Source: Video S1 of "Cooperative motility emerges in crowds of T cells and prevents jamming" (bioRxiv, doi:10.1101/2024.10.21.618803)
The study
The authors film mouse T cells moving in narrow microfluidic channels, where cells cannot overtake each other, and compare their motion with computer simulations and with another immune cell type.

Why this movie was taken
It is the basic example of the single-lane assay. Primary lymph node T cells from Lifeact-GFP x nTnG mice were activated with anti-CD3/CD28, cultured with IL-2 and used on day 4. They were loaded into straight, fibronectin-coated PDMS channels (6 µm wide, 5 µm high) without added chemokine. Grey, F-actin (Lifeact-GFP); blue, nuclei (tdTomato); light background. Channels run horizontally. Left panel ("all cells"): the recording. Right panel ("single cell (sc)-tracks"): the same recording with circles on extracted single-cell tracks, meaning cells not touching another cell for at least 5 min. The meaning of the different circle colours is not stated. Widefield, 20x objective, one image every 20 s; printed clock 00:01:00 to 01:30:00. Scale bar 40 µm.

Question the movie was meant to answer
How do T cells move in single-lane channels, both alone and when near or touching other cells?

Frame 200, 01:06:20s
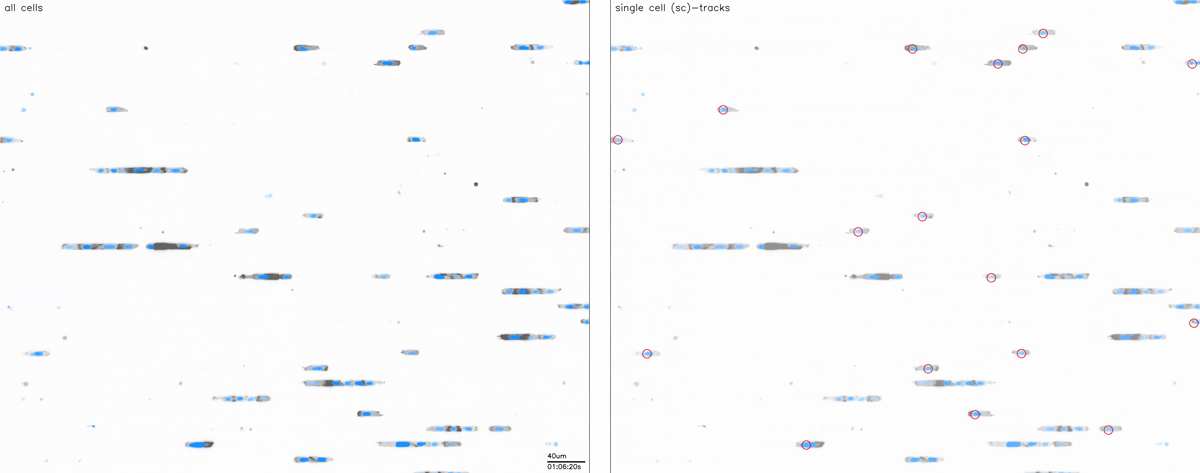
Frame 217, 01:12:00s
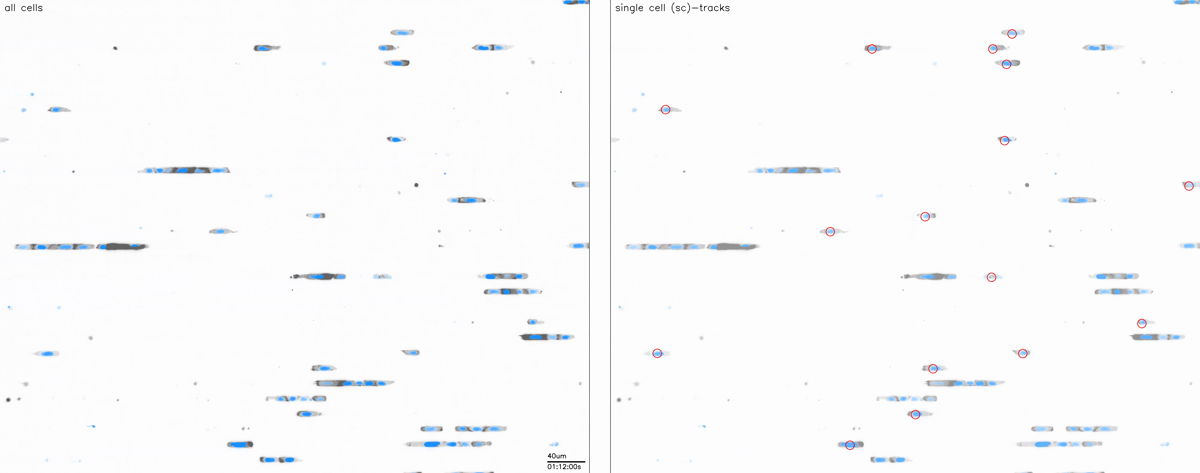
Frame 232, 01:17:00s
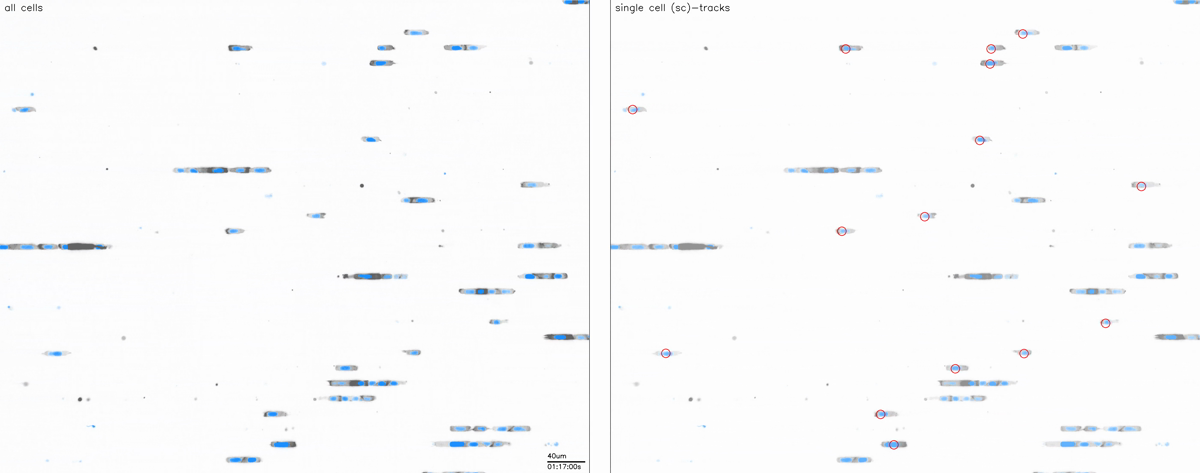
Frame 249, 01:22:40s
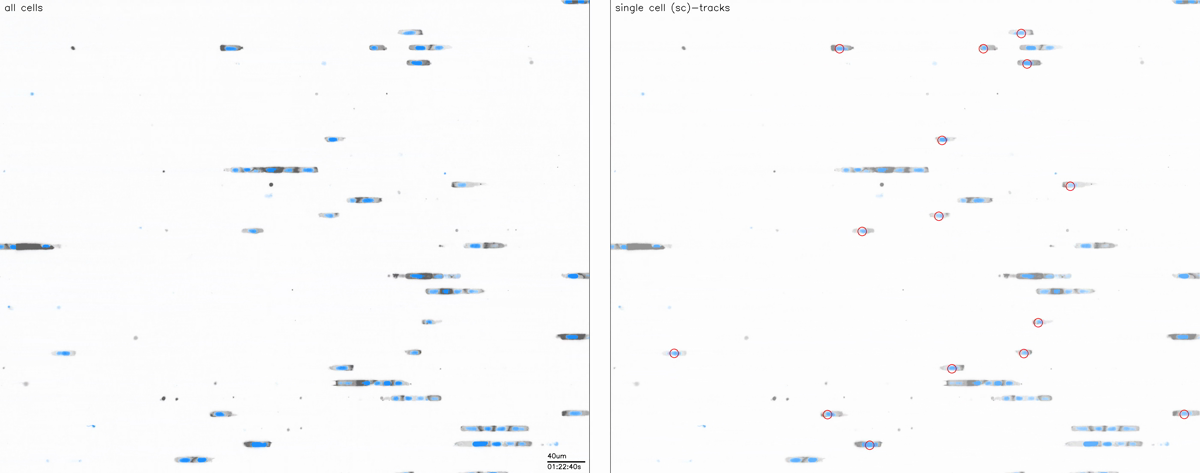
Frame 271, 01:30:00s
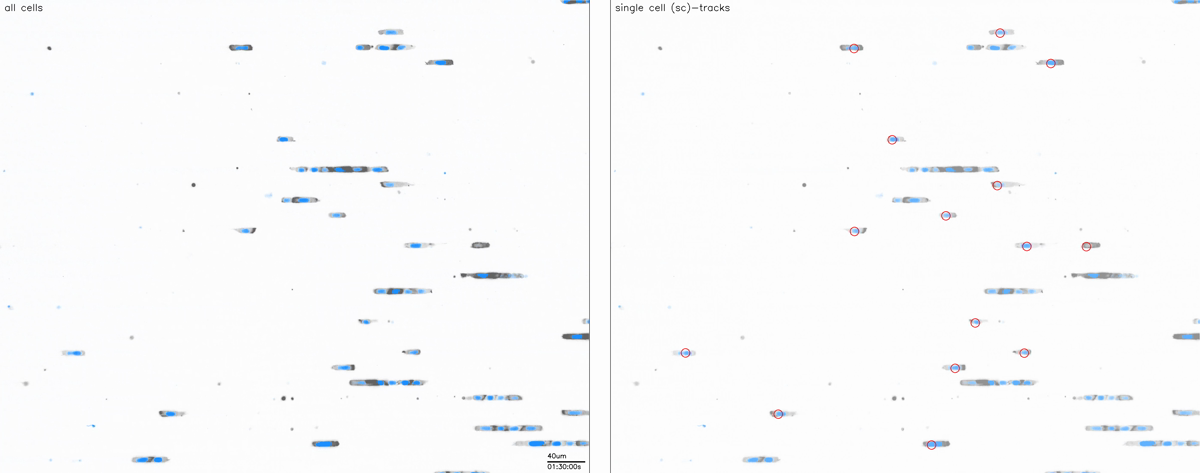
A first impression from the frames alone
A single cell seems to push a long column of fluid ahead of it. Seen: from about 1:12 the speck travels left well ahead of the pale cell at a nearly constant distance, roughly 170-200 µm, while both cover about 200 µm. Nothing visible connects them. Inference: one T cell fills the lane well enough to act as a piston, so it moves fluid and could act hydraulically on others far beyond contact. This matters because 'single' cells are defined by absence of touching, yet may still feel distant lane-mates. Known: confined cells in narrow channels can sense hydraulic resistance.

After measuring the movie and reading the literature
Specks in narrow lanes move with T cells
In narrow lanes, a drifting speck nearly 200 micrometres ahead of a T cell slows and speeds up with it, and in 9 of 17 lanes specks clearly track their neighbouring cell or cell train, as if T cells were leaky pistons pushing fluid, although nobody has tested whether the cells cause the flow or whether it affects other cells.

The speck is real and moves in step with the cell. After the pale cell enters at frame 214, a round dark speck about 172-203 µm ahead travels left with it and stalls when it slows. Their velocities correlate at 0.93 without delay. The first reader's distance was right, but the gap grows: the speck covers 250 µm, the cell 209 µm.

I then tracked moving specks in every lane. In 65 segments from 17 lanes, 55 specks moved the same way as the adjacent cell or train and 32 had r above 0.5; pairs from different lanes gave 49% and 10%. Lane-mean r exceeded 0.5 in 9 of 17 lanes. The coupling is therefore common but not universal: 8 segments were negative and 4 lanes were near zero. Video S3, another recording, repeats it for one cell (r=0.96); the other three movies opened could not test it.

The best explanation is a leaky piston: a cell or train nearly fills the lane and moves its fluid. Slopes above one in 16 of 22 well-correlated segments fit specks near the fast centre of duct flow, but those segments were selected and overlap. Leak is suggested by cells that advance while the fluid does not follow, and by one speck that appears to slip past a cell.

That cells cause the flow is not tested. No one perturbed them, there was no usable cell-free lane, and some specks move with no cell in view. Flow common to all lanes is excluded by uncorrelated lanes; flow private to a lane is not.

Whether distant cells feel it is also open. Speed fluctuations of 22 non-touching lane-mate pairs correlate weakly (p=0.035 filtered, 0.06 unfiltered). Directions agree in 84% of observations against 49% across lanes, yet loading, earlier contact or collision losses could do that, and agreement falls slightly at long gaps.

In the searched text and supplement the paper says nothing about displaced fluid. Fig. S4 finds high, flat alignment and assigns it to global bias; lane flow could look similar, so that plot does not exclude it. Fig. 2d shows specks without comment. I did not view Figs 3-6.

Confined neutrophils are already known to push red cells and beads in 5 x 5 µm channels (PMC7220926). What remains is a new case in T cells and their trains. Tracer beads, and lane-matched correlations over all nine T cell movies excluding pairs that had touched, would decide the rest.

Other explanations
1. Flow private to each lane, from pressure or from unseen cells off-screen, carries specks and perhaps the cell. For: specks move in lanes with no cell in view. Against: zero-lag locking to the visible cell in the named pair; in lane y about 322 moving fluid does not drag the steady cell. Not excluded, about 17%.
2. Flow common to all lanes. Against: different-lane speck r -0.03. About 2%.
3. Self-moving speck or migrating fragment. Against: round, nucleus-free; specks in many lanes follow cells on both sides. About 3%.
4. Invisible tether. Against: the speck is ahead, faster than the cell, and the gap grows. About 2%.
5. Drift, compression or display artefact, or chance. Against: static debris stays put; other-lane null; repeats in another recording. About 1%.
6. For lane-mate alignment only: shared entry side, earlier contact, or loss of head-on pairs by collision. Not excluded and at least as likely as hydraulics.

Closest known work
Nearest, passages opened: PMC7220926 (Nat Commun 2020). Same: in 5 x 5 µm channels a red cell 100 µm ahead of a neutrophil moved at comparable speed; 2 µm beads moved as neutrophils advanced in 3 x 5 and 5 x 5 µm bifurcations (N=5); particles were bypassed in 10 x 5 µm channels; authors conclude neutrophils push fluid, and that raised hydraulic resistance biases the next cell. Different: human neutrophils, fMLP gradient, added tracers, few examples. Left as new here: mouse T cells and T cell trains without added chemokine, accidental debris, 17 lanes with other-lane nulls, correlation without distance decay, signs of leak.
Listings only, not opened: PMC11495937 (imposed fluid forces reverse tightly confined cells) and PMC9561764 (hydraulic resistance and migration).
The open-access search surfaced no T cell report; it was limited.

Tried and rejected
Constant gap: rejected, it grows. Universal tight piston: rejected. Common flow across lanes: rejected. Decay of speck coupling with distance: none detected. First lane-mate test used unmatched pairs (27 pairs, median r 0.18); repeated with gap- and order-matched pairs (22 pairs). First S3/S4 kymographs included the lane borders and were discarded. Neutrophil alignment, 62% by lane mean (59-65%) against 57% across lanes, comes from crowded automatic tracks and different loading, so it is not a hydraulic control. Not run: lone cells versus trains, exclusion of pairs that had touched, lane-block permutation.

